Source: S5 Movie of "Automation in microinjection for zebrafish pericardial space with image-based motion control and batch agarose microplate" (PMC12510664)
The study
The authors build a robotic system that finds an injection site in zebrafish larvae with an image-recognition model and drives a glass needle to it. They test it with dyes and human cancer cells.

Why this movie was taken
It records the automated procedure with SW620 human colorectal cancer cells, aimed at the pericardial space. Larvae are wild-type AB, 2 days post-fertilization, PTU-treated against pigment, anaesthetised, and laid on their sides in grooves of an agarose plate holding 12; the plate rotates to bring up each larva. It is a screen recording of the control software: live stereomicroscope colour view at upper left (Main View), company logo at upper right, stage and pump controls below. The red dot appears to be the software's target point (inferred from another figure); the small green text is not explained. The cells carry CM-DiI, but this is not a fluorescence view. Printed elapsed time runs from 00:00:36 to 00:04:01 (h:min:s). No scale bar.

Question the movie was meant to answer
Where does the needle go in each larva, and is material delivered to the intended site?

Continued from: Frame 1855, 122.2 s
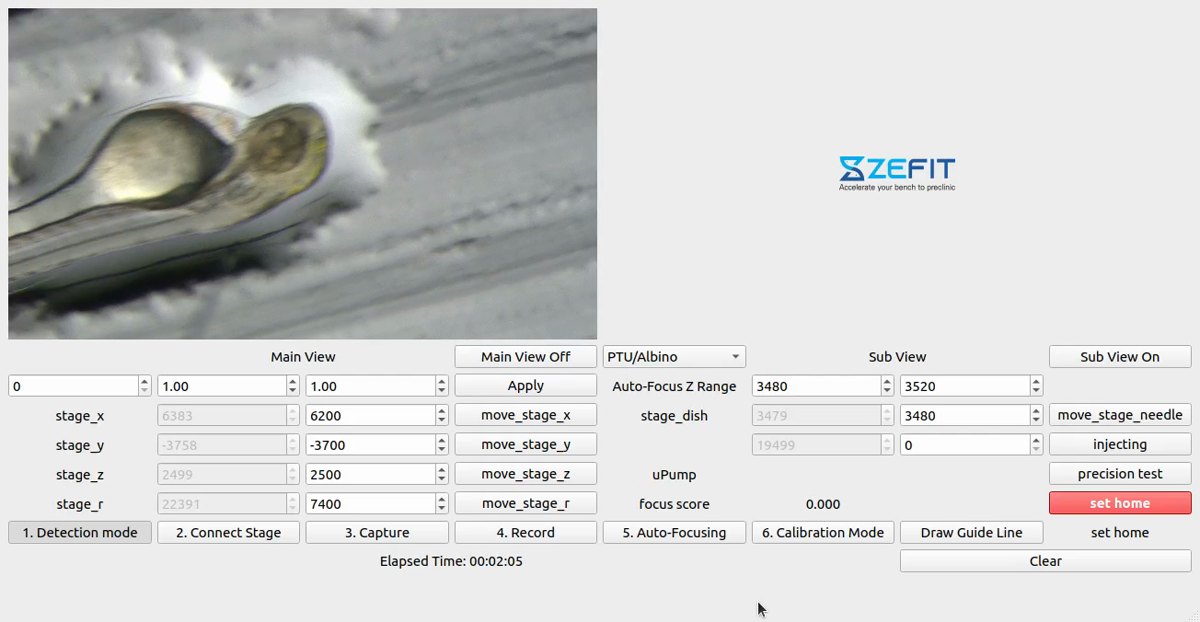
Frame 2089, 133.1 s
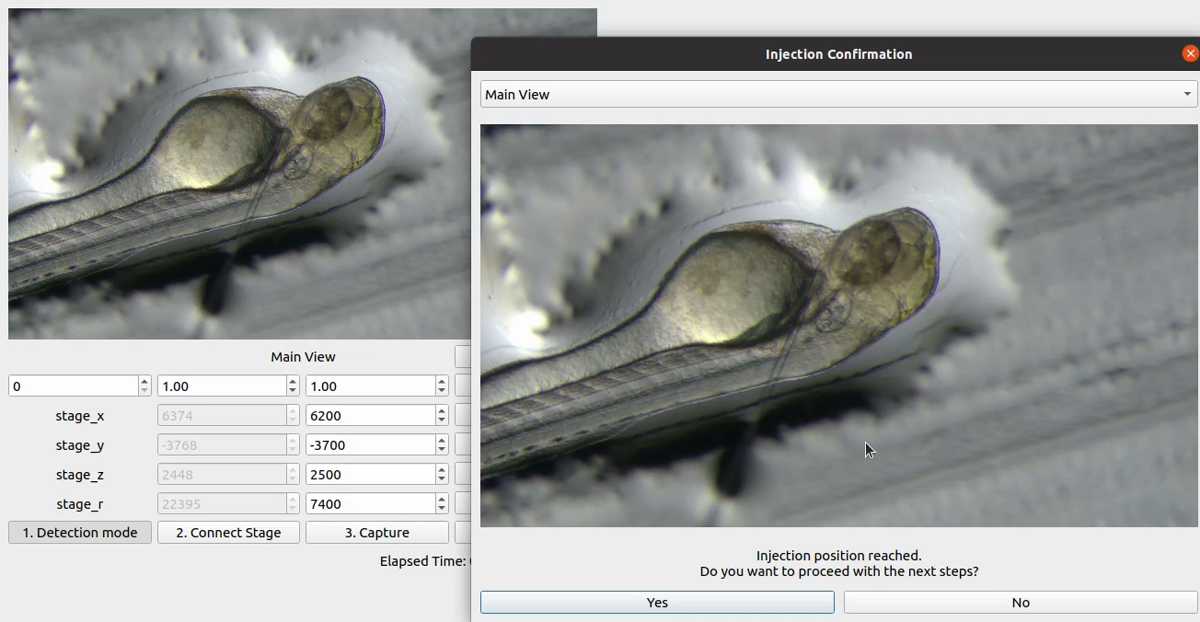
The fifth larva's pericardial cavity is now probably taking up SW620 suspension. In focus, the larva is intact, with eye, otic vesicle, yolk and muscle segments distinct, and the target point lies in the pericardial region near the eye. By 128.6 s the injector reads 20120 and the glass shaft crosses the body just behind the otic vesicle toward the notch between yolk and head, but its tip is unresolved.

As the injector backs off to 20079 by 130.1 s, the head slips slightly dorsally while the yolk moves less. This again fits glass dragging a limp body rather than an escape response. The narrow, pale, glistening space between yolk and eye loses its clear glints at about 130.8 s, just after the needle stops, and is wider, tan and finely grained by 133.1 s. Cells entering would explain this; release of the needle's pull could help widen the space, and slight reddening within it suggests that a filling heart contributes. No bleeding or yolk leak is visible, and the needle is still in place.

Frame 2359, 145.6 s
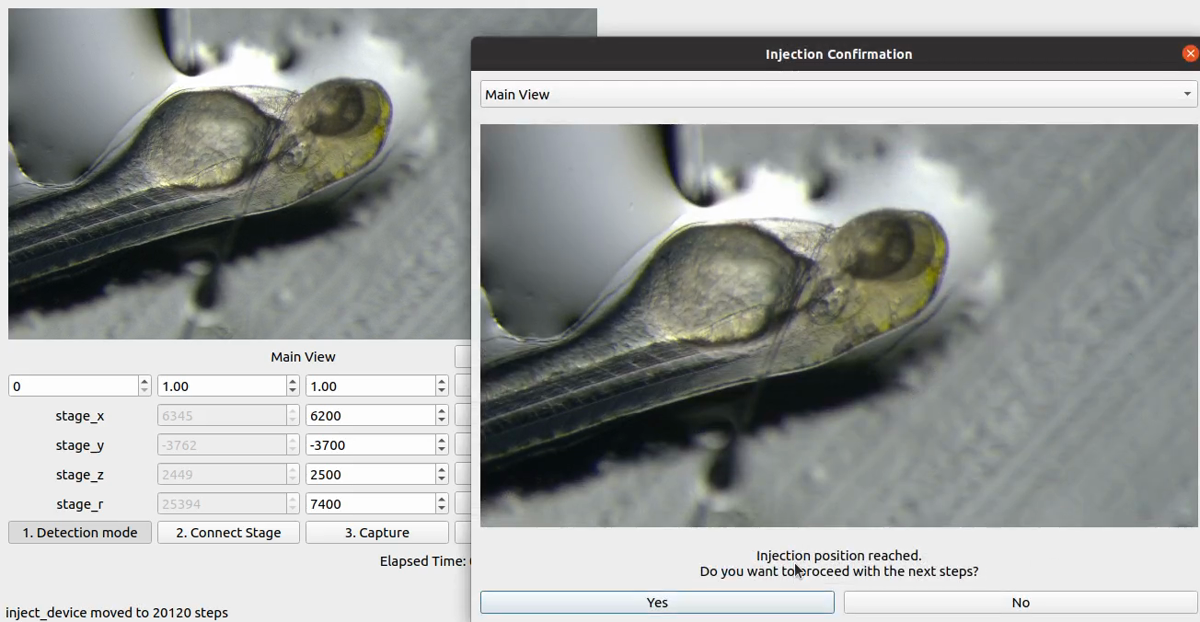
The fifth larva is released with its cavity still filled, and a sixth becomes the host, with no delivery yet evident in the new fish. In the fifth, the injector is back at 19500 by 136.4 s. Its pericardial space is wider than before contact and evenly tan and granular, and at the detection focus (137.5 s) the clear gap beside the eye has gone. Retained SW620 cells probably account for that, with heart and wall tissue contributing. The red tint that lay in mid-cavity before the visit is now mainly at the yolk's front edge, with no visible bleeding or leak.

The sixth larva's target point lies near the ventral wall between yolk and eye. At 20120, the shaft crosses the trunk toward the notch between yolk and head, its tip still unresolved. The pericardial space stays mostly pale, with fine lines beneath its wall near the eye; these may be folds of wall pressed by the glass, but they do not prove piercing. The larva shows no obvious flinch.

Yellow patches along its head are probably xanthophores, whose pigment PTU spares because it blocks melanin synthesis. They should not be mistaken for injected material.

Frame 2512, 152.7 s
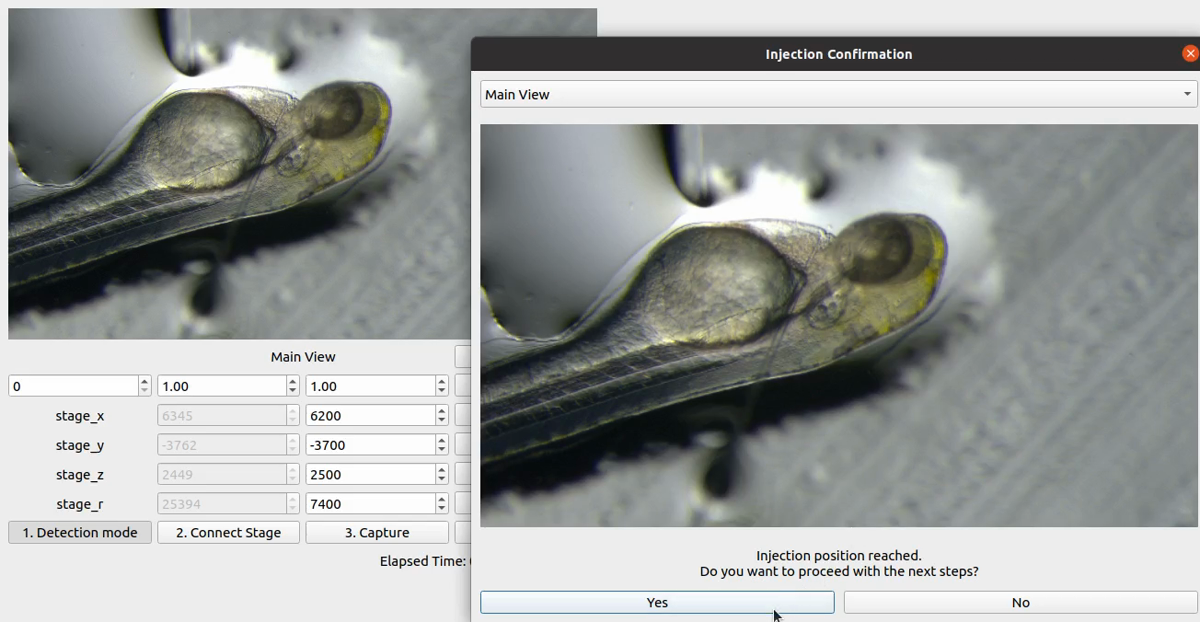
The sixth larva's pericardial cavity probably receives SW620 suspension here, with a cleaner sequence than in most earlier fish. As the injector drops from 20120 to 20049 by 149.1 s, the head shifts slightly dorsally, again as if the glass were dragging limp tissue, and the ventral wall folds into a sharp notch beside the eye. Tan, grainy material then appears in the previously pale space near the yolk's front. It extends toward the eye through 152.7 s, while the yolk, eye and otic vesicle hold almost still.

The wall notch also softens over these last seconds, which would fit fluid and cells filling a slack cavity, although the wall could simply be rebounding from the needle's pull. Most of the material appears after the shift, so movement alone explains it poorly; a filling heart could still contribute. The grain stays beneath the ventral wall, with no visible plume, bleeding or yolk leak. The shaft remains in place, its tip unresolved, so retention after withdrawal is untested.

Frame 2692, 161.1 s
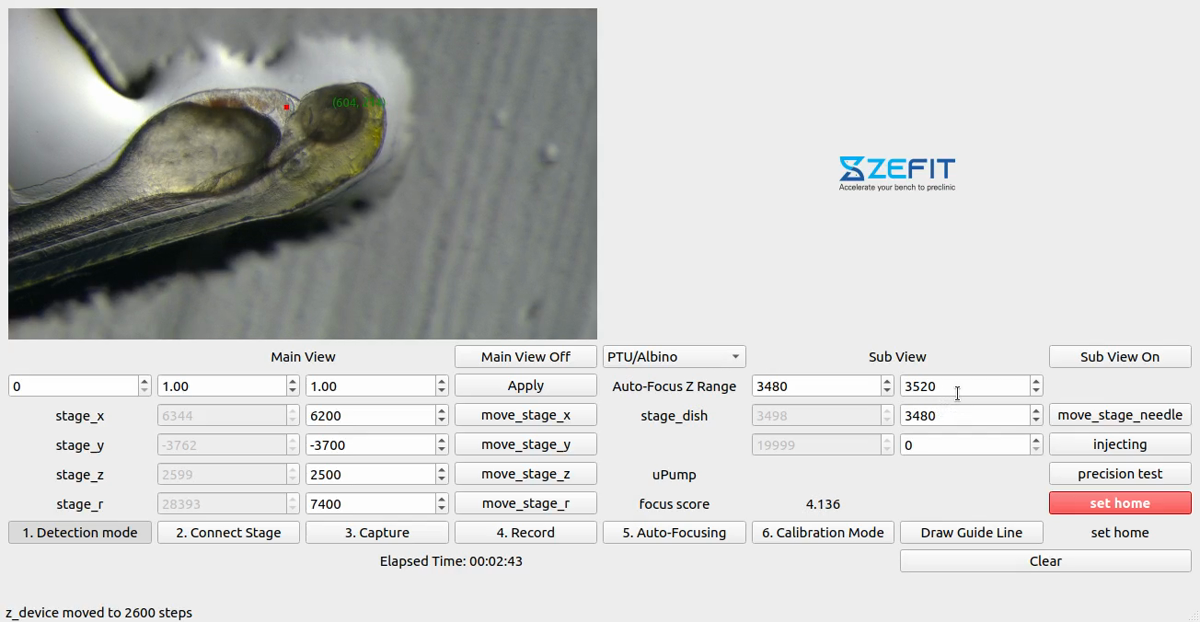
The sixth larva comes off the glass without obvious injury and with its cavity still filled, and a seventh, still uninjected, becomes the host. In the sixth, the injector is back at 19500 by 153.9 s. The ventral wall is smooth again, and tan, fine grain still occupies the space between yolk and eye, which was pale and clear before the visit. That favours SW620 cells staying in the pericardial cavity, although heart and wall tissue cannot be excluded at this size. There is no visible bleeding or leak.

The seventh larva lies intact, its target point in the pericardial region beside the eye. A reddish, mottled area stretches from mid-cavity back along the ventral front of the yolk, probably haemoglobin in blood within the heart and at its inflow; a bright, clear gap of fluid lies beside the eye. A site there should keep the needle clear of the venous blood. The needle's dark tip passes over the dorsal trunk at 158.7-160.2 s and then moves off, with the injector at 19999, so this is a pre-contact baseline: graininess after injection must exceed the mottling and fill the clear gap to suggest delivery.

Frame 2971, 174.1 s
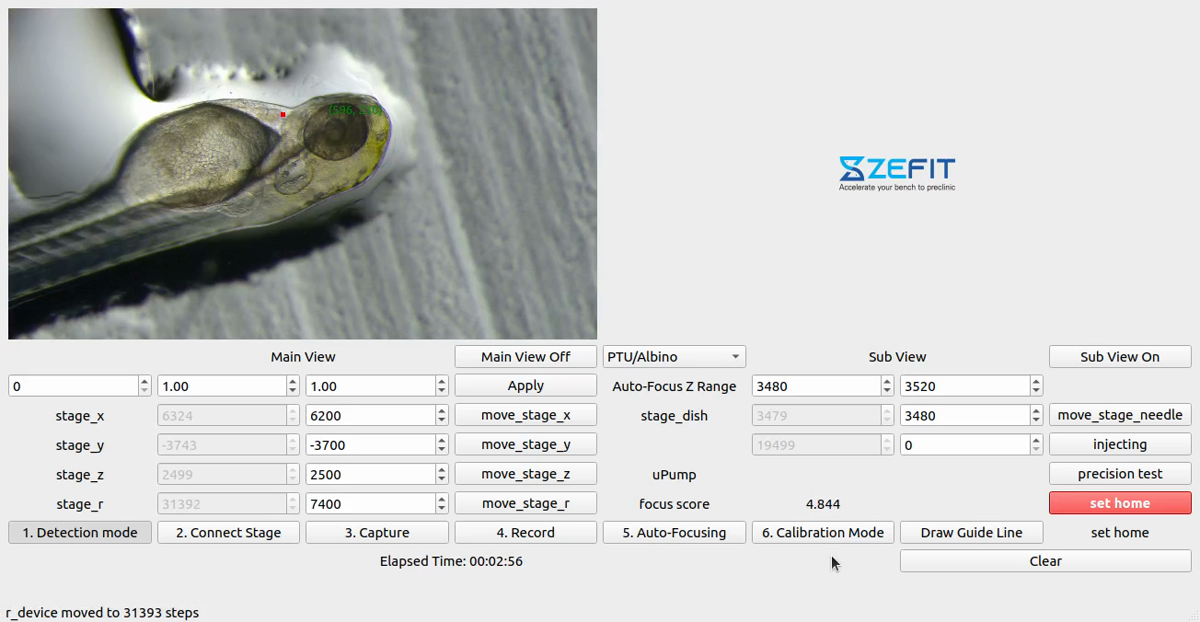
The seventh larva's pericardial cavity probably receives SW620 suspension. The injector strokes to 20140, returns to 20120 and backs off to 20068 by 165.4 s, with a faint shaft crossing the trunk. The head rolls so that both eyes overlap, again a limp fish pushed by glass. At 163.5-165.4 s the space beside the eye is still pale and glistening; from about 166.5 s, with the needle at rest, it turns evenly grained and darker. It stays so after the injector returns to 19500 by 169.9 s. At the detection focus (171.3 s) grain fills the clear gap that lay beside the eye before contact. Roll and heart tissue could contribute, but the yolk barely moves during the change.

The warm tint in mid-cavity flickers until about 166 s and then fades, leaving a compact red patch at the yolk's front edge. Blood may be hidden by the suspension or pushed back toward the inflow; the two cannot be separated here. The yolk and wall remain intact, with no visible bleeding or leak.

An eighth larva follows, with its target point near the ventral wall between yolk and eye. Its pericardial space is pale with little red, a cleaner background for detecting incoming cells; no needle is present yet.

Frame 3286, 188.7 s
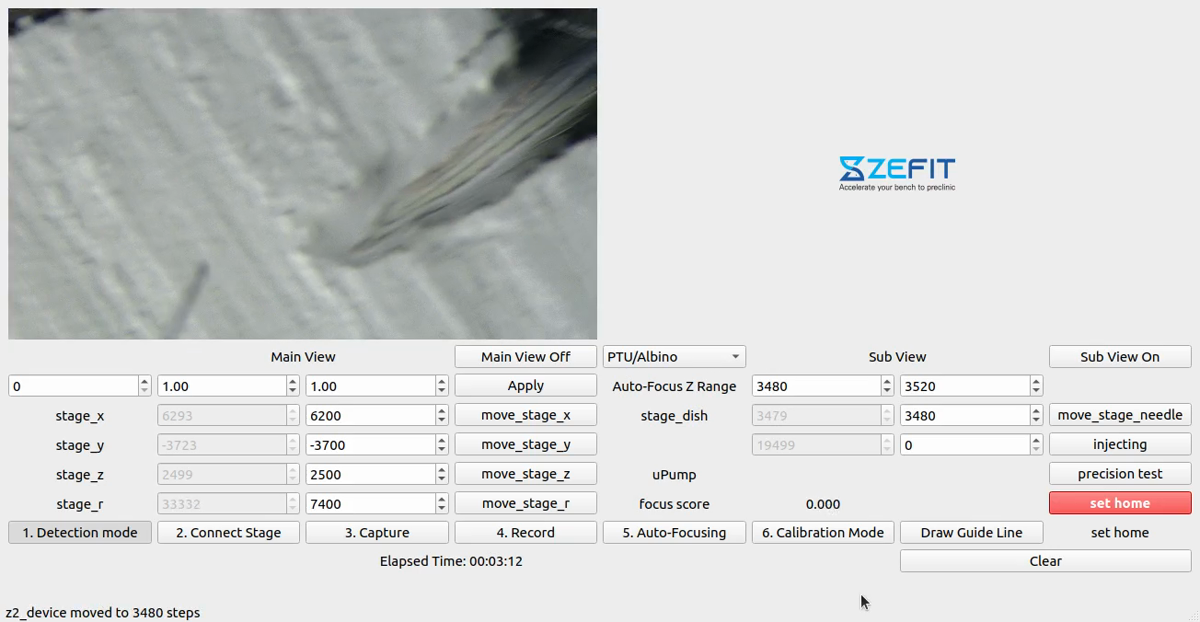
The eighth larva's pericardial cavity probably receives SW620 suspension here, with an unusually still body. With the injector stopped at 20068, the glass shaft is clearer than usual, crossing the trunk just behind the otic vesicle toward the junction of yolk and head; its tip is still lost in tissue. At 181.4 s the space beneath the ventral wall is pale, with a fine network of lines. From 181.7 s it darkens and by 183.8 s is tan-red and evenly grained, while the yolk, otic vesicle and shaft hold still, so needle drag cannot explain it. The reddish tone suits blood in the heart, but a heartbeat would come and go, whereas the grain stays.

The larva does not flinch. After withdrawal (19500 at 186.2 s) the grain remains, the space is fuller than before contact, and the yolk and ventral wall stay intact, with no visible bleeding or leak. A faint warm tint is still visible in mid-cavity, so the heart is not wholly hidden. The plate then turns, and the eighth larva's trunk and tail tip sweep out of view by 188.7 s, before the next host arrives.

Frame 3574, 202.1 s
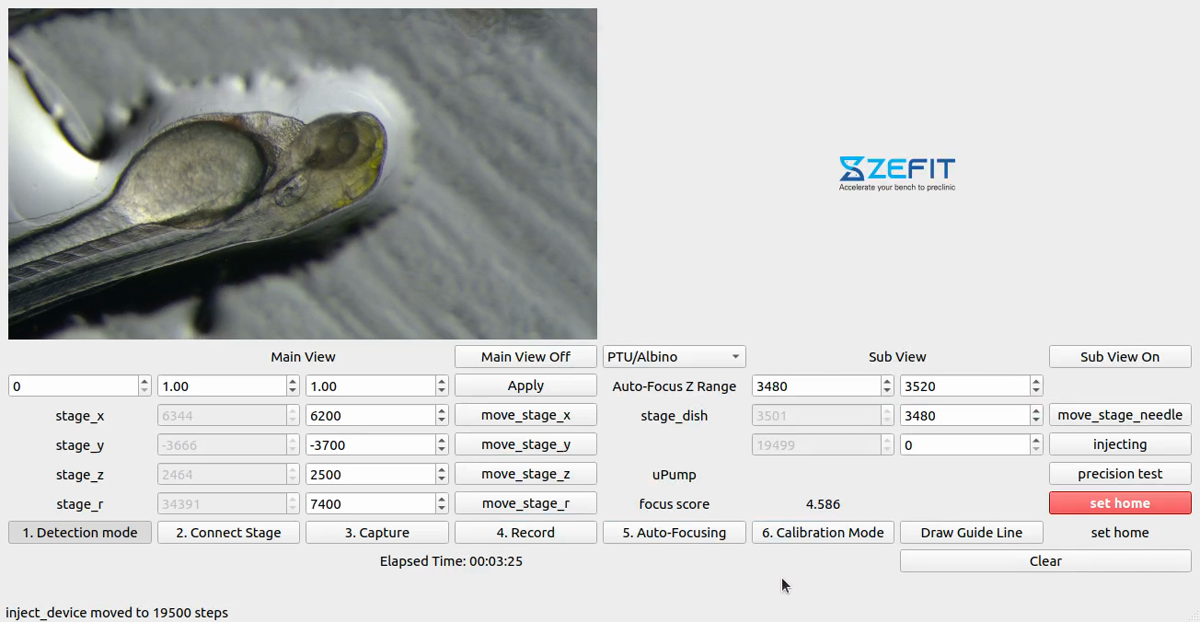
The ninth larva now becomes a host and is released apparently unharmed, but delivery of SW620 cells to its pericardial cavity remains unproven and is among the weakest cases. This larva's yolk, otic vesicle and muscle segments are intact, and its target point lies between yolk and eye near the ventral wall.

After the injector reaches 20120 and drops to 20089, the glass shaft crosses the trunk at the otic vesicle, its tip again lost in tissue. The larva holds still from 197.6 to 199.9 s, and the cavity shows no distinct swelling or new clump and does not darken as the earlier fish did. Its contents look somewhat more finely grained toward the eye at about 201-202 s, as the needle leaves. A small or late release could do this, but heart and wall tissue look similar.

A red-orange band along the yolk's front ventral edge is probably blood returning to the atrium; it stays beside the yolk rather than spreading through the cavity, arguing against haemorrhage. After withdrawal (19500 by 201.8 s), the yolk and ventral wall keep their outline, with no visible leak.

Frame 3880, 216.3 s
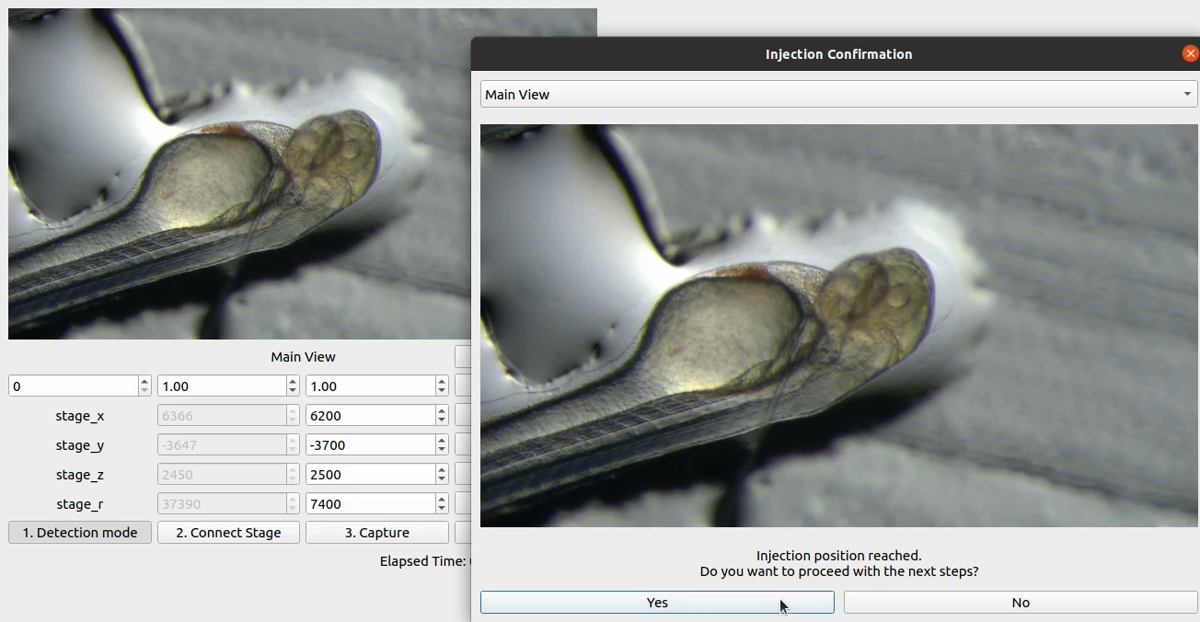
A tenth larva becomes the host, and its pericardial cavity probably receives SW620 cells. The fish arrives intact, with its target point between yolk and eye, and the needle's tip is seen over the yolk's front at 206.7-207.0 s before it is repositioned. Once the injector reaches 20120, the faint glass shaft crosses the trunk just behind the head, and both eyes now overlap, again fitting a limp, anaesthetised body rolled by contact.

The injector backs off to 20078 by 212.6 s. At 213.0 s the space beneath the ventral wall is still pale and glistening near the eye; by 214-215 s, with the yolk almost still, gold-tan grain fills it. It does not build further by 216.3 s, and the wall shows no clear added swelling. A brief ejection would produce this; the beating heart or a slight tissue shift could contribute, and tip and flow remain unresolved.

The red patch lies along the yolk's ventral front, probably blood at the heart's inflow. It stays there rather than spreading through the cavity, so there is no sign of haemorrhage. The needle is still in place.

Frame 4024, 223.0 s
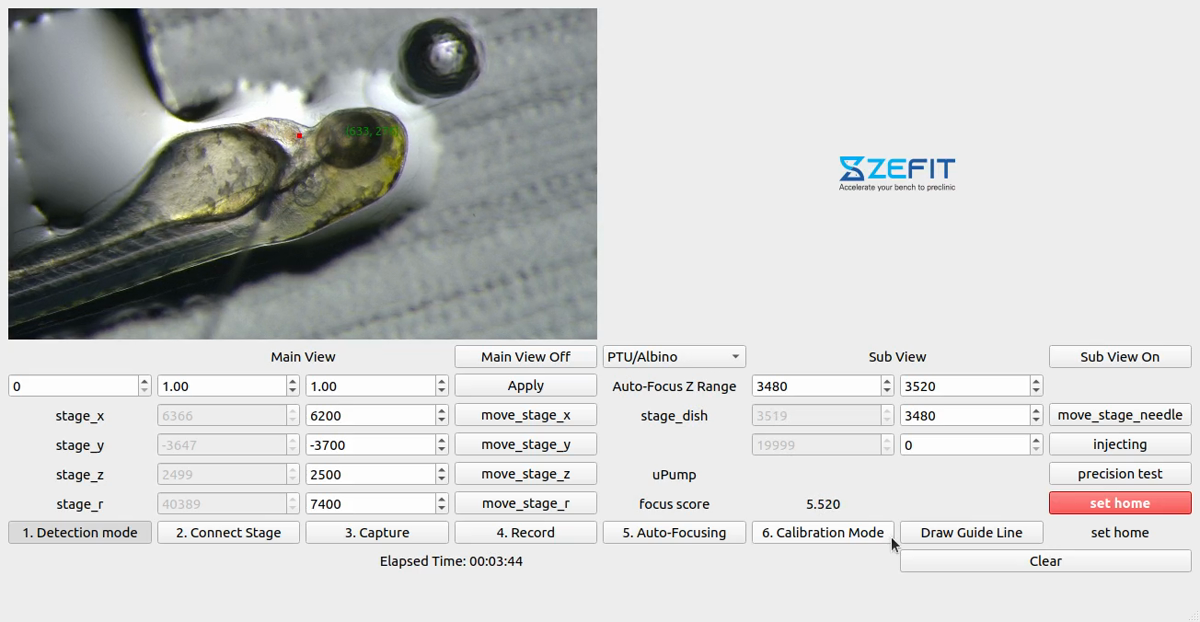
The tenth larva is released without obvious injury, and an eleventh becomes the host. In the tenth, the injector is back at 19500 by 217.4 s and the shaft is gone. Its ventral wall stays domed over tan, grainy contents, and its head stays rolled, so neither depends on the glass still pressing. At the detection focus (218.9 s) the clear gap that lay beside the eye on arrival has gone. Retained SW620 cells are probable, though the rolled head and heart tissue could add to this look. The blood patch stays on the yolk's front edge, with no visible bleeding or leak.

The eleventh larva keeps more pigment: its eye is much darker than the tenth's, and branched grey patches over the yolk are probably melanophores that PTU only partly suppressed. They precede injection, so they are not cells. The target point lies beside the eye, in a pale pericardial space with a reddish tint, probably blood in the heart. This space looks grainier by 223.0 s, but refocusing explains that before any injection: the injector is only at 19999, with the needle's dark tip just appearing behind the otic vesicle.

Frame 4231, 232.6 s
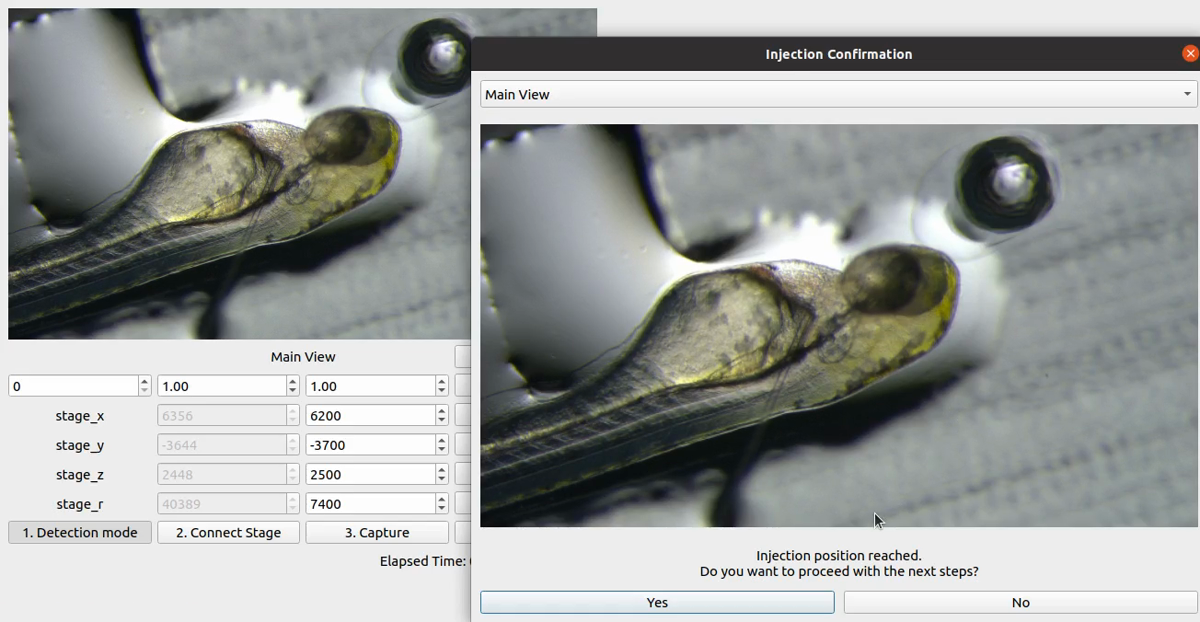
The eleventh larva's pericardial cavity probably receives SW620 suspension here, with evidence close to the sixth's. After the injector reaches at least 20113 and drops back through 20098 to 20078, the glass shaft crosses the trunk just behind the otic vesicle, pointing toward the front of the yolk; its tip is lost in tissue. The cavity between yolk and eye is still pale and bright at 227.8 s. It becomes tan and granular by 229.4–231.1 s and denser by 232.6 s, mostly after the last reported needle step.

The leftover melanophores on the yolk hold their places throughout, so gross movement of the fish explains this poorly. A slight head shift or the filling heart could still contribute. The grain stays beneath a smooth ventral wall, with no plume outside it.

The red patch, probably blood at the heart's inflow, stays at the yolk's front edge and varies in extent. There is no visible bleeding, yolk leak or flinch, and the needle is still in place, so retention is untested.

